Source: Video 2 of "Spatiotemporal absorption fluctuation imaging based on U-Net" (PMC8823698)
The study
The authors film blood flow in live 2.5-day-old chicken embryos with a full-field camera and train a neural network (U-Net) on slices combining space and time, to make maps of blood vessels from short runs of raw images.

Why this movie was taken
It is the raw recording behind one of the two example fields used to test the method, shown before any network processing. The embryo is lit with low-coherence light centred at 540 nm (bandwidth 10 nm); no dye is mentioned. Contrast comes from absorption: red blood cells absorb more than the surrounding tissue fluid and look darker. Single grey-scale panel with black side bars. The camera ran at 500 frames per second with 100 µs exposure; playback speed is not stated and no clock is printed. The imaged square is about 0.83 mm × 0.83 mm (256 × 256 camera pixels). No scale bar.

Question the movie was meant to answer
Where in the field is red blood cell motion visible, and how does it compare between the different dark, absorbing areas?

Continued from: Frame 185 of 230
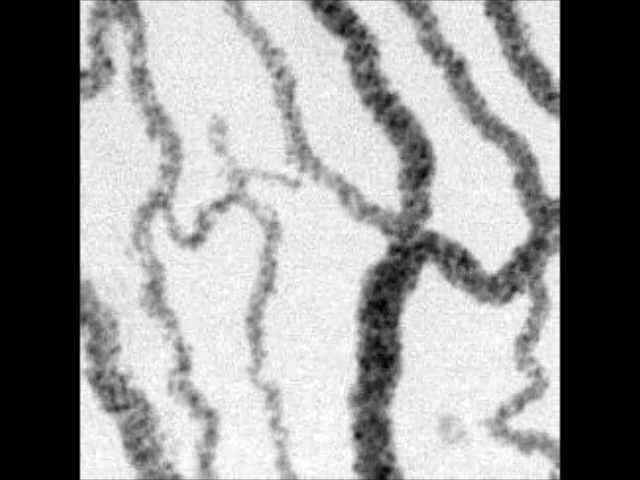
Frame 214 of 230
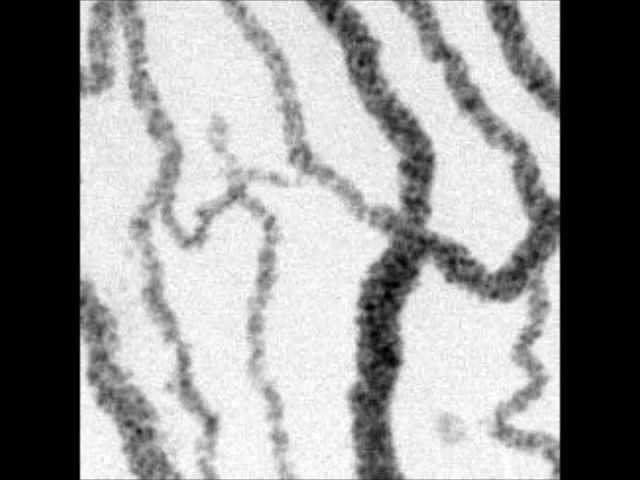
Red cells in the small link deliver the dense bead to the vessel nearer the trunk early on. The thread behind it fades and breaks up; by the end a denser group occupies the arch-side half and beyond, moving on with a pale stretch still ahead. This repeats the earlier crossings, so the lumen is open and irregularly supplied. The rest of the network passes through another pulse, slow near the start, fast midway and slow again by the end.

At the top of the feeder, a gap at the branch point opens and closes early. Farther down, its lower bend becomes cell-poor and partly refills as new cells come up, again passing plasma. In the vessel between the feeder and the broad channel, the lower column narrows to one side, leaving a small remnant on the other. Cells are probably crowding along part of the lumen, so apparent width there need not mark the wall.

The trunk and cross-branch keep carrying cells from below the junction outward at steady calibre. Both isolated patches keep their form and position, without through-flow.

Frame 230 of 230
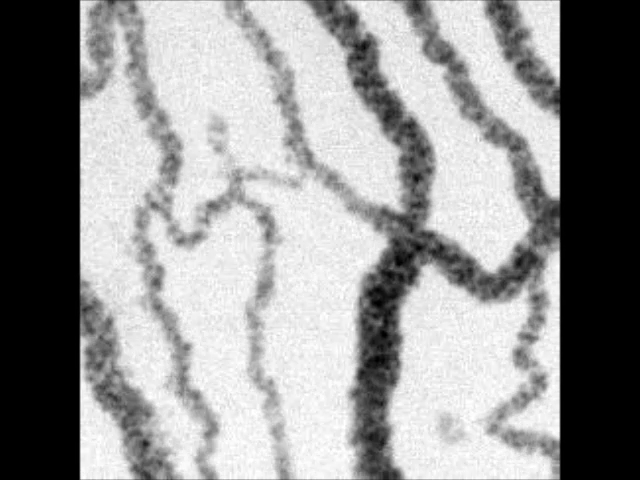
Red cells accelerate out of a last trough as the recording ends. In the vessel leaving the right end of the cross-branch, a pale notch in their column moves 35–40 µm outward during part of the interval, about 5–6 µm per frame. In the small link, the denser group keeps moving, about 30 µm in all, and its tip nearly reaches the vessel nearer the trunk without stalling. The vessel between the link and the trunk ends as a smoother, thinner column whose trunk end is denser, probably because cells arrive unevenly from the junction. A late gap between the winding vessel's arms resembles earlier plasma gaps.

Over the whole recording, cells move one way in every connected vessel. The lower trunk feeds the upper trunk, the cross-branch and the vessel toward the link; the thin feeder supplies both the arch and the link. All speed up and slow down together about every 28 frames, about eight pulses in all. Both isolated patches absorb light without through-flow. Their sharp, unchanging outlines make stalled or otherwise stationary cells likelier than out-of-focus blood.

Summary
The embryo's branched vascular network, probably yolk-sac plexus, carries primitive red cells whose haemoglobin absorbs near 540 nm, while plasma stays nearly transparent. Cells move one way in every connected vessel throughout. The lower trunk feeds the upper trunk, the cross-branch and a narrower vessel; speed times squared width roughly balances across this junction, so it is a true division. A thin feeder alongside the trunk divides into the arching vessel and a small link. Other streams merge: the link with the narrower vessel, and the arch with the vessel next to the broad channel.

All connected vessels speed up and slow down together, by about 20% around the mean, every 28 frames: slowest near frames 20, 48, 75, 105, 133, 162, 189 and 217. Flow never stops or reverses, and calibres show no clear pulse. If each pulse is a heartbeat of about 0.4–0.6 s (PMC3402486, PMC10586597), frames lie some 14–21 ms apart, not 2 ms, and the movie spans about 3–5 s. Cells then move roughly 0.1–0.15 mm/s in the link, 0.2–0.45 mm/s in narrow vessels and 0.6–0.9 mm/s in the trunk.

The link received cells in groups. Leading cells reached the next vessel near frames 45 and 88, a dense bead moved along it during frames 150–190, and another group was nearly across at the end. Plasma gaps travelled with the flow in other narrow vessels. Several sudden changes in darkness were contrast shifts lasting a frame or so.

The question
The movie answers it well for direction. Red cell motion is visible in all connected vessels. By eye it is easiest to follow where cells are sparse: the link shows a gap at frame 39, a nearly completed crossing at frame 81 and a moving bead between frames 156 and 185. In the densely absorbing trunk cells advance about a diameter or more per frame, so the grain looks reshuffled, but its drift still gives direction. The trunk and the broad channel carry the fastest cells and the link the slowest, so here the wide channels are also the faster ones.

Both isolated patches absorb light without through-flow and keep a sharp, unchanging texture from frame 1 to frame 230, while cells in the feeder travel more than 1 mm. Stalled or otherwise stationary cells are likelier than out-of-focus blood in both. Cell-free plasma flow would be missed.

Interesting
1. The small link repeatedly fills with cells and then carries mostly plasma. The feeder itself delivers cells unevenly, and cells may also favour the arch, the wider and faster daughter. I am confident that supply is intermittent, but unsure how the causes divide. Counting cells in all three branches over many heartbeats, with a plasma tracer, would separate them.

2. The patch beside the arch keeps its beaded form and a faint, constant thread to the branch point; the lower patch faces a small spur on the winding vessel. They could be new sprouts, regressing branches or cells outside vessels. Confidence is good that their cells are stationary and low for their fate. Focal stacks, an injected plasma dye and hours of imaging, followed by endothelial staining, would test this.

3. The pulse reaches even the narrowest vessels as a change in speed without a visible change in calibre. The steady component could reflect elastic storage upstream, and whether this trunk is arterial or venous is not shown. A simultaneous heartbeat signal, stated frame times and a wider view back to the heart would settle both the time scale and the vessel's identity.

